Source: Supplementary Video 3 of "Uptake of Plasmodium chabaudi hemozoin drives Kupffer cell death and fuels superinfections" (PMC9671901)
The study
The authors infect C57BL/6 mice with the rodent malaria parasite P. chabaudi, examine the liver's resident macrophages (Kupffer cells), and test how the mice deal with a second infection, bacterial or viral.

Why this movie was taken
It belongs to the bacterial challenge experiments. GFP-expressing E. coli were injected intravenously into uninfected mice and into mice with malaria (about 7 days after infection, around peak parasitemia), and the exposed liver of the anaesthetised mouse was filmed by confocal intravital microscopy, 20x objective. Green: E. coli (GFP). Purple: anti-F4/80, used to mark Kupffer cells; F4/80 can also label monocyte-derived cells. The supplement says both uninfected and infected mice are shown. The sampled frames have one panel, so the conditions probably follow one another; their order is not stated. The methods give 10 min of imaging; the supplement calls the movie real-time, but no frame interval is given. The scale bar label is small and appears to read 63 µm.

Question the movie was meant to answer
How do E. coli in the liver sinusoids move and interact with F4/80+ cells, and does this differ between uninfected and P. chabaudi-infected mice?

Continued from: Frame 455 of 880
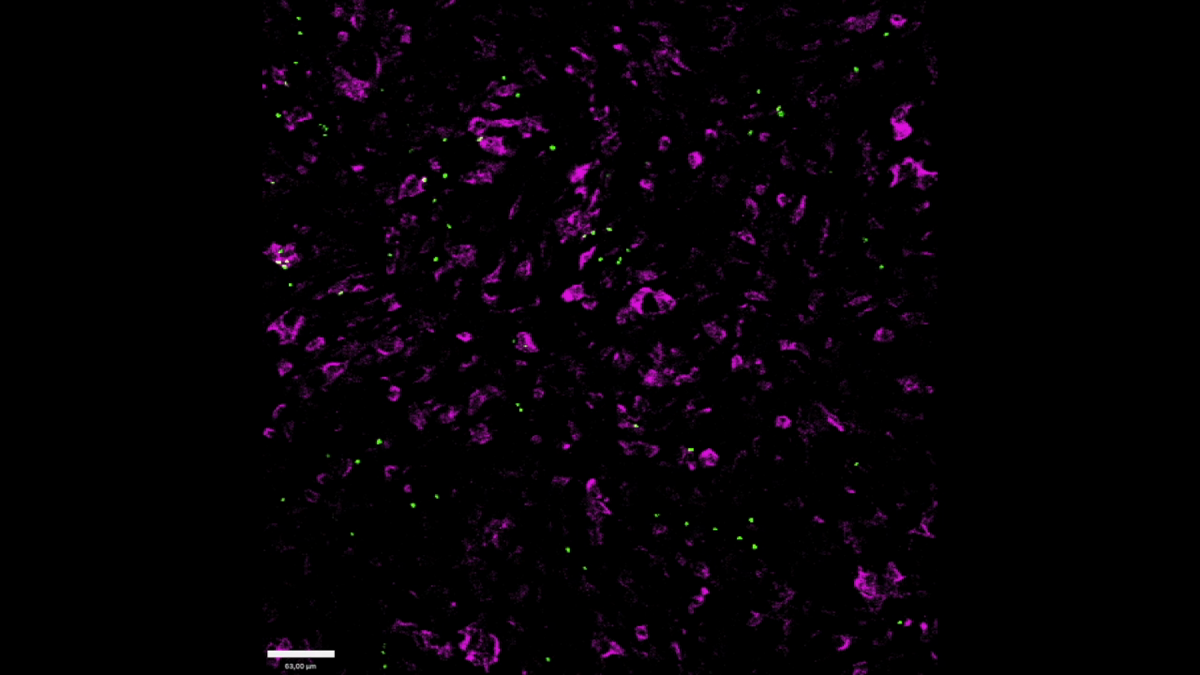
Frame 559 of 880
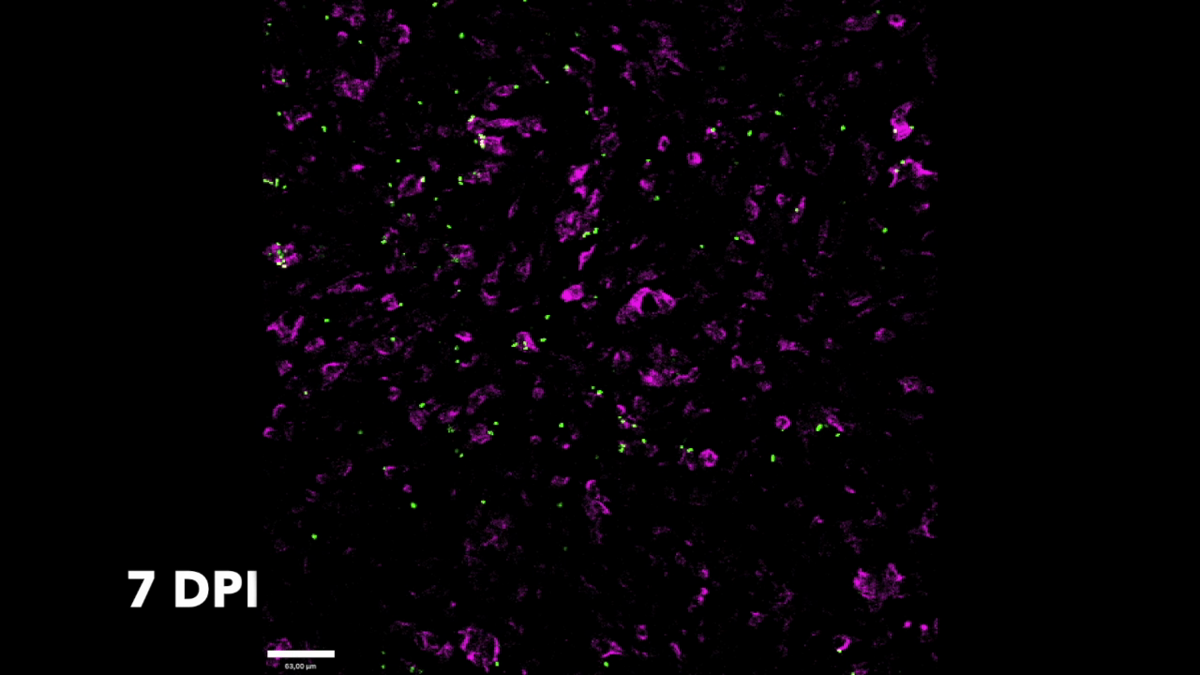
The infected liver passes quickly from heavy through-traffic to retention. At first about thirty bacteria per scan are seen once and gone, more than at any stage of the control; by the end only about three per scan are, while stationary ones climb to about 120. The free-flowing bacteria have been caught here or elsewhere, or delivery has dropped. The "7 DPI" caption confirms the infected mouse.

The macrophages take part, unevenly. The ragged cell fills within about a dozen scans and then keeps its group. The contacts on the compact and hollow-looking cells persist and now count as captures; the compact cell gains several more, and the bulky cell beside the elongated macrophage collects a cluster. Just over half of the stationary bacteria touch F4/80, which covers about 15% of the tissue even with a margin, so binding to these cells is well above chance.

The big ragged cell gets only brief or faint contacts. The cell with the dark gap keeps none, but a bacterium lies inside the gap for two scans and another for one before each disappears. That suggests the gap is a perfused sinusoid, so lack of flow does not explain its emptiness; altered receptors or prior uptake might. Nothing yet shows a general failure of trapping; killing cannot be judged.

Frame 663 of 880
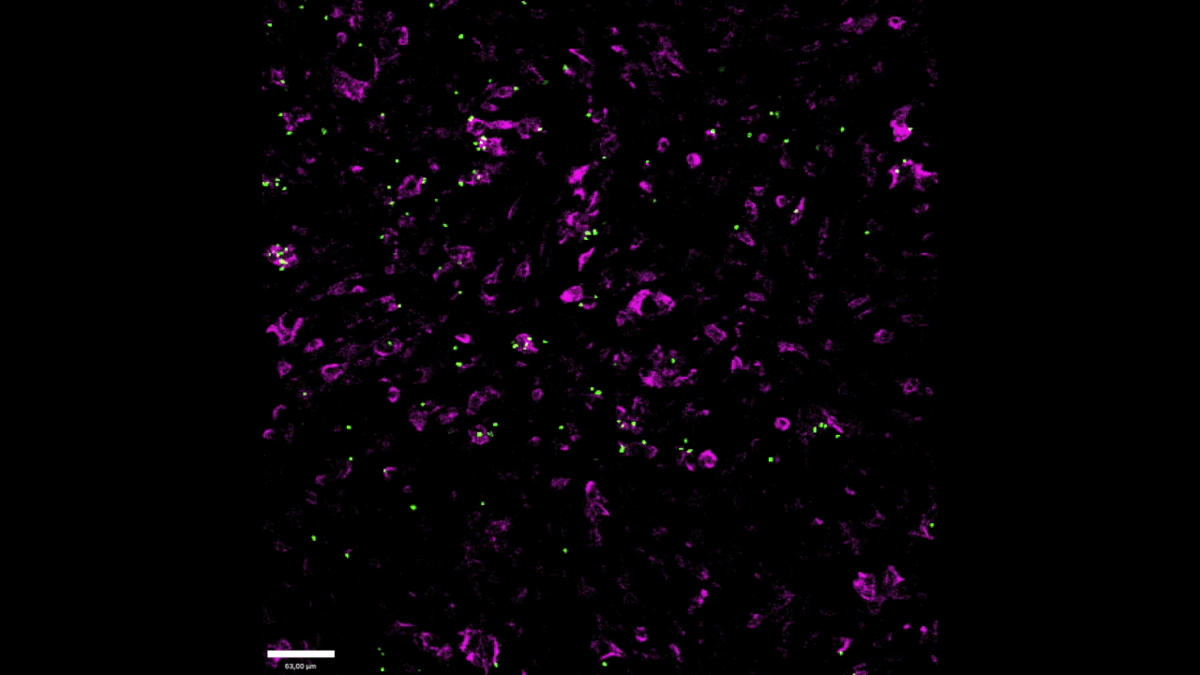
The infected liver has shifted from filling to mostly holding: about 120 arrested *E. coli* now dominate, and only one or two per scan are seen passing. The ragged cell, the compact cell and the bulky cell beside the elongated macrophage all keep their clusters, so binding on loaded macrophages withstands flow throughout this interval. A small F4/80+ cell shows the selectivity seen in the control: it retains one bacterium throughout, while a second rests beside it midway and is then gone. A brighter clump nearby lasts only a moment, probably carried past by blood.

On the big ragged cell, a bacterium that had been faint brightens in place over the last third of the interval. It was probably moving into focus rather than newly caught. The cell with the dark gap and a Y-shaped cell still carry none in view.

Away from clear F4/80, some bacteria persist throughout, but several others vanish from one scan to the next at full brightness. A sudden loss fits detachment better than a fading GFP signal. The scarcity of passing bacteria could mean that the blood is being depleted, but blood counts would be needed. Persistent GFP shows retention, not survival or killing.

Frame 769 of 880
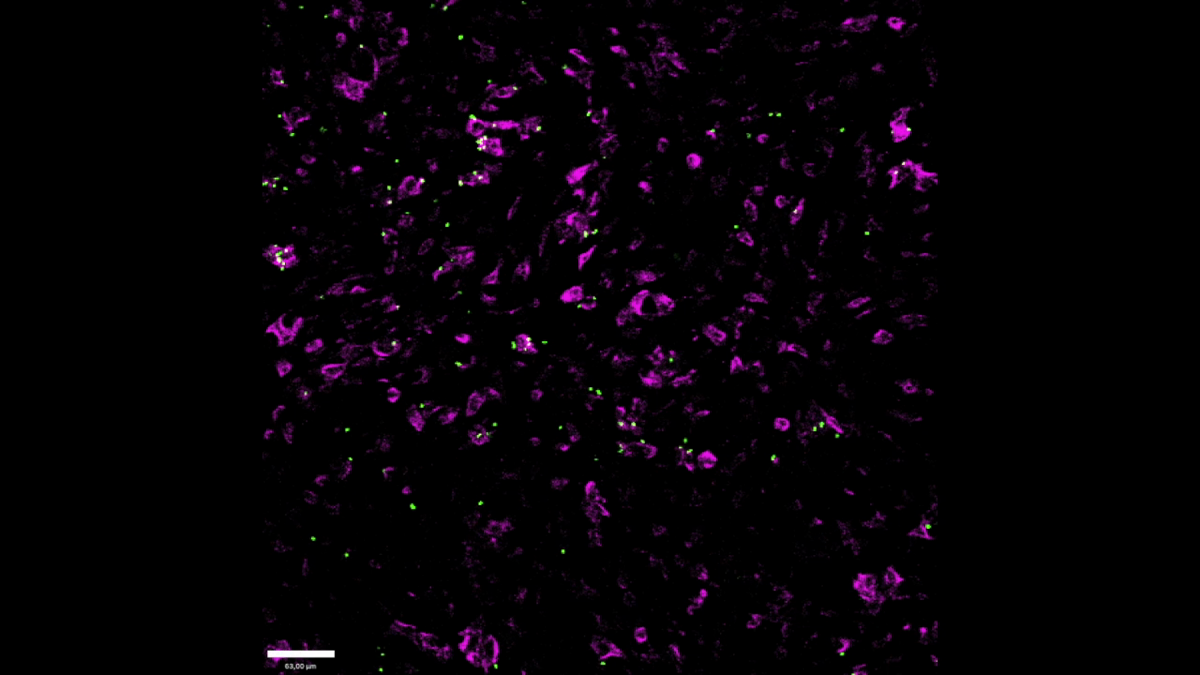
The infected liver's macrophages remain in the holding phase, keeping most of their *E. coli* while only about one new bacterium per scan settles. The ragged cell, the compact cell and the bulky cell beside the elongated macrophage still carry their clusters, so adhesion or uptake has secured these bacteria against flow. The big ragged cell keeps its bacterium throughout, so it is not incapable of binding, as its emptiness might have suggested. The elongated macrophage gains a bacterium over its mid-body, showing that even cells with bacteria at their ends can probably take more.

One capture now changes. The bacterium that the small F4/80+ cell has held loses about half of its GFP within a few scans and stays dim, while the cell's F4/80 does not change. Uptake into an acid, degrading compartment could do this, as could death of the bacterium or a slight change of depth; the movie cannot choose. Elsewhere the group beside a patchy F4/80+ cell thins slightly.

The cell with the dark gap and the Y-shaped cell remain empty in view, so the load stays uneven. Scarce arrivals again fit depletion of circulating bacteria, without proving it. Persistent GFP on stationary macrophages supports preserved trapping at peak infection, but cannot show whether they kill their catch.

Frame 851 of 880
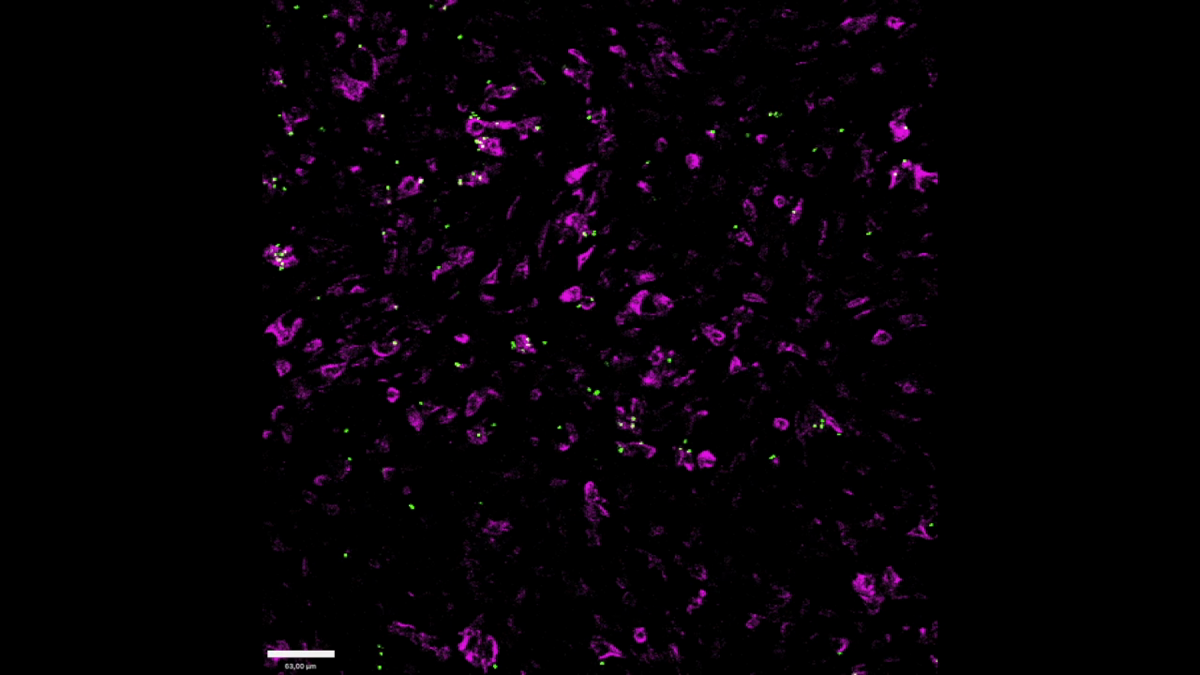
The infected liver's macrophages continue to hold most of their *E. coli*, while bacteria lying apart from them prove less secure. The ragged cell, the compact cell and the bulky cell beside the elongated macrophage keep their clusters, and the elongated cell retains its recent mid-body bacterium, so that contact now counts as a capture. One end of the elongated cell gathers a few more, even though only about one bacterium per scan is now seen passing.

Two losses in the sparsely stained region look different from each other. A long-held bacterium apart from F4/80 slides about 9 µm, stays there for several scans still bright, and then is gone, which fits weak adhesion giving way to flow. Another, at the centre of a faint F4/80+ cell, fades in place over a few scans while the cell's F4/80 stays, which fits GFP loss after uptake, though a small change of depth remains possible.

The dark gap in the large empty cell gradually opens while its position holds, either through slow remodelling or a small focal drift.

The holding phase therefore persists. Stationary F4/80+ cells trap bacteria in both livers, despite their different shapes; the movie supports retained capture during malaria, but not equal efficiency or killing.

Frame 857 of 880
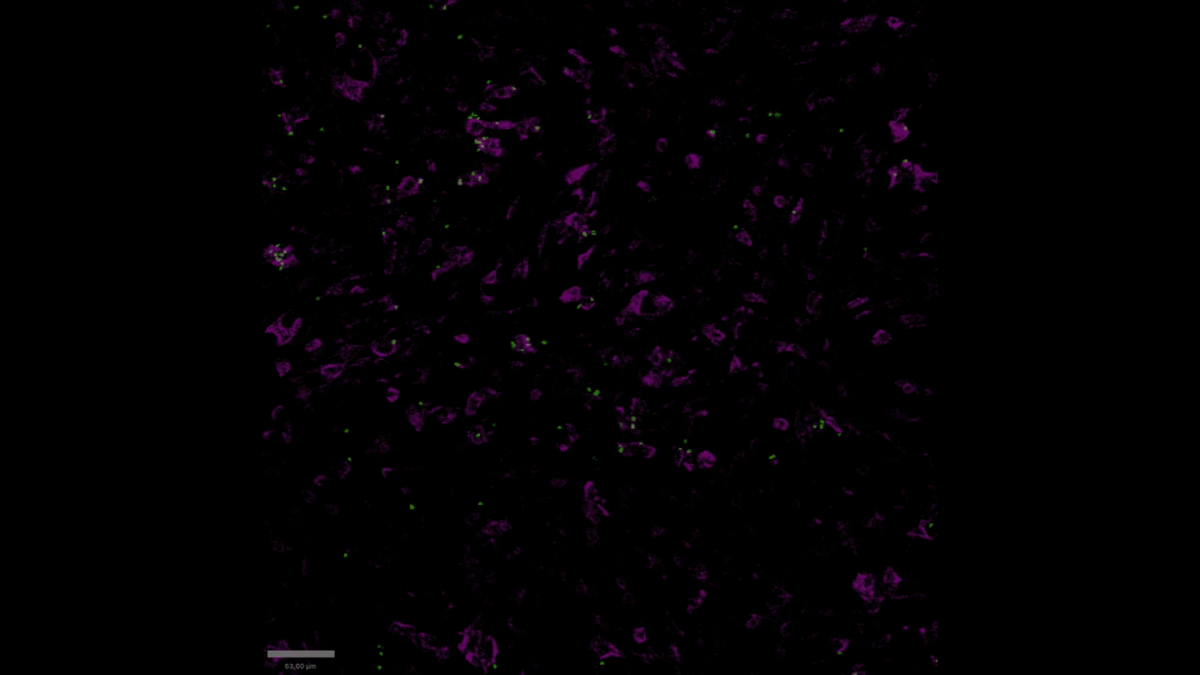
The infected liver's macrophages are still holding their *E. coli* as the recording ends. The ragged cell, the compact cell, the bulky cell and the elongated macrophage beside it all keep their bacteria in place, so retention on F4/80+ cells lasts to the final view. The shared dimming of GFP, F4/80 and the scale bar is a closing fade: once it is allowed for, GFP on the loaded cells is unchanged, so it is not bacterial killing or macrophage loss.

Bacteria apart from large macrophages remain less settled. Two isolated points vanish, and another is replaced by a point about 13 µm away that then stays nearby, either one bacterium that slipped and re-arrested or a loss and a new arrival. In the sparsely stained region a point that had been flickering brightens, which is probably a small change of depth rather than a new capture.

Peak malaria therefore leaves trapping by stationary macrophages in place here, though comparing efficiency needs bacterial counts, and killing needs viability measurements.

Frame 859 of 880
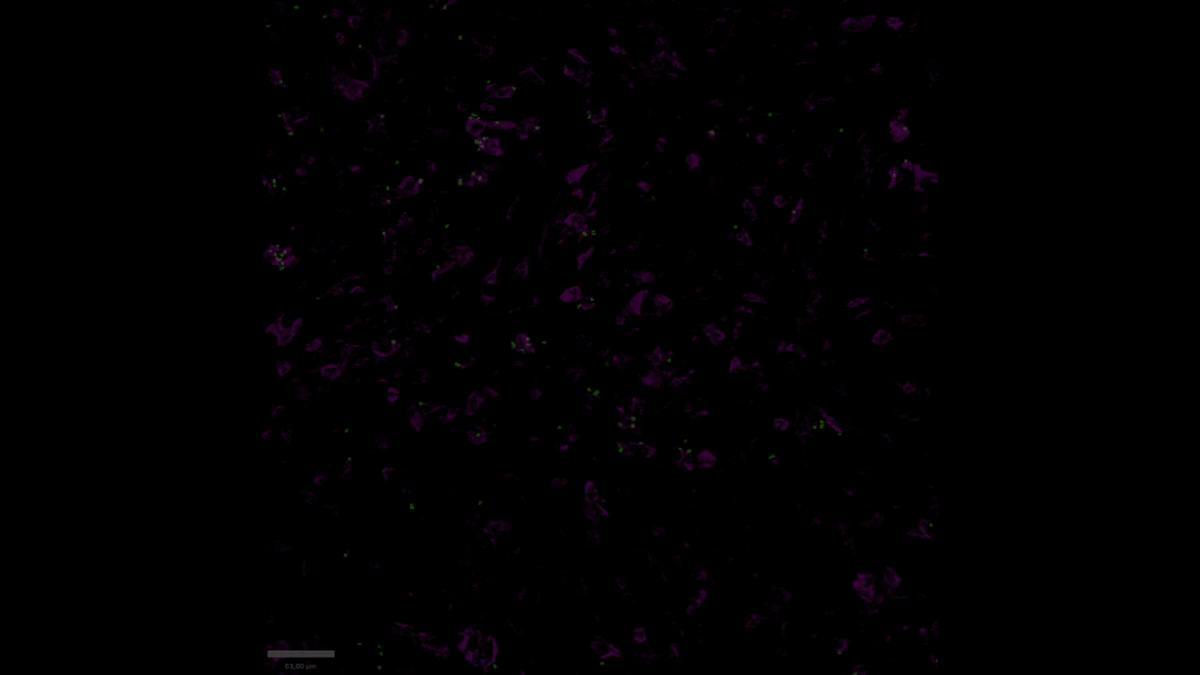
The infected liver's macrophages show no clear change in what they hold. The ragged cell, the compact cell, the bulky cell and the elongated macrophage beside it all keep their *E. coli* in the same places, and the cell with the dark gap and the Y-shaped cell still carry none in view. GFP, F4/80 and the scale bar dim together as the closing fade continues, so the weaker signal does not mean killing or loss of cells.

A single step this deep into a fade can show that bacteria stay in place, but little else. One member of a pair lying apart from large macrophages nearly disappears and one new point appears elsewhere; at this signal level neither can be read as detachment or arrival. No macrophage process comes into view beside the bacteria that had none, so this step adds nothing on who holds them: endothelium and out-of-plane macrophages both remain possible.

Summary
Kupffer cells and other F4/80+ macrophages act as a fixed filter in the liver sinusoids: blood delivers the bacteria, and cells already in place bind them. With no scan interval given, I use frame numbers; in both clips one scan fills three frames. In the uninfected liver, slender, branched macrophages had no visible *E. coli* at frame 31. The first were arriving and stopping by frame 57, stationary ones reached about 160 by frame 239, and about twenty per scan were still seen once and gone. Later losses mix real turnover with slow focal drift.

The *P. chabaudi*-infected liver appeared by frame 449, captioned "7 DPI" by frame 504. Its F4/80+ cells were rounder, bulkier and often hollow-looking. Passing bacteria started at about thirty per scan, fell to about three by frame 559 and about one by frame 663, while some 120 stayed put. Macrophages did not visibly crawl toward bacteria in either liver. The closing dimming is an edit, so it does not show killing.

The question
The movie answers this partly. *E. coli* move through both livers in a way that fits blood flow, and some arrest on stationary F4/80+ cells (frames 57–431 uninfected; 455–859 infected). Trapping therefore persists near peak malaria.

The supplement describes bacteria flowing freely in co-infected mice and arrested almost at once in unchallenged ones. This movie does not show so simple a split. The infected clip has the densest free flow, but only in its opening scans; in the control, free flow is less dense but lasts much longer. Of bacteria already stationary on F4/80+ cells, about 85–90% were still there twenty scans later through most of the infected clip, against a third to a half in the control, and the control figure is lowered by drift. Earlier bead experiments also found better hepatic trapping during the crisis of self-healing *P. chabaudi* malaria (cited in PMC2679048). But each condition is one field, and dose, flow and scan interval are unknown. Fewer passing bacteria could mean faster capture anywhere in the body, or less blood reaching this field. Efficiency, engulfment and killing need blood counts, matched timing and viability measurements.

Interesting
Load is uneven in the infected liver. The ragged and compact cells carry clusters, while the cell with the dark gap and the Y-shaped cell keep none in view. Bacteria twice lay inside that dark gap early on and then left (frames 459–479), so the cell probably wraps a perfused sinusoid and lack of flow is a poor explanation. Prior uptake of parasitised cells, altered receptors or monocyte origin remain. The pattern is fairly certain, the cause is not. CLEC4F, TIM4, hemozoin imaging and a plasma dye would separate these.

Bacteria leave view in two ways. Several apart from F4/80 vanish at full brightness, one after sliding about 9 µm (by frame 835), as if detaching. A few on F4/80+ cells fade in place while the cell does not (frames 249–273, 707–725 and about 800–815), which could be GFP loss after uptake. The contrast is visible but the cases are few, and depth changes could mimic the fades. Focus-stabilised z-stacks with pH-sensitive *E. coli* would test it.

About four in five arrested bacteria in the control, but fewer than half in the infected liver, lie away from in-plane F4/80. Hidden macrophages hold at least one clump: it stayed bright in place while the F4/80+ cell beneath it drifted out of focus (frames 239–431). The wider F4/80 cover in infection explains only part of the difference. Endothelium, neutrophils or platelets could hold the rest. Volumetric imaging with CD31, Ly6G and CD41, or Kupffer cell depletion, would tell.

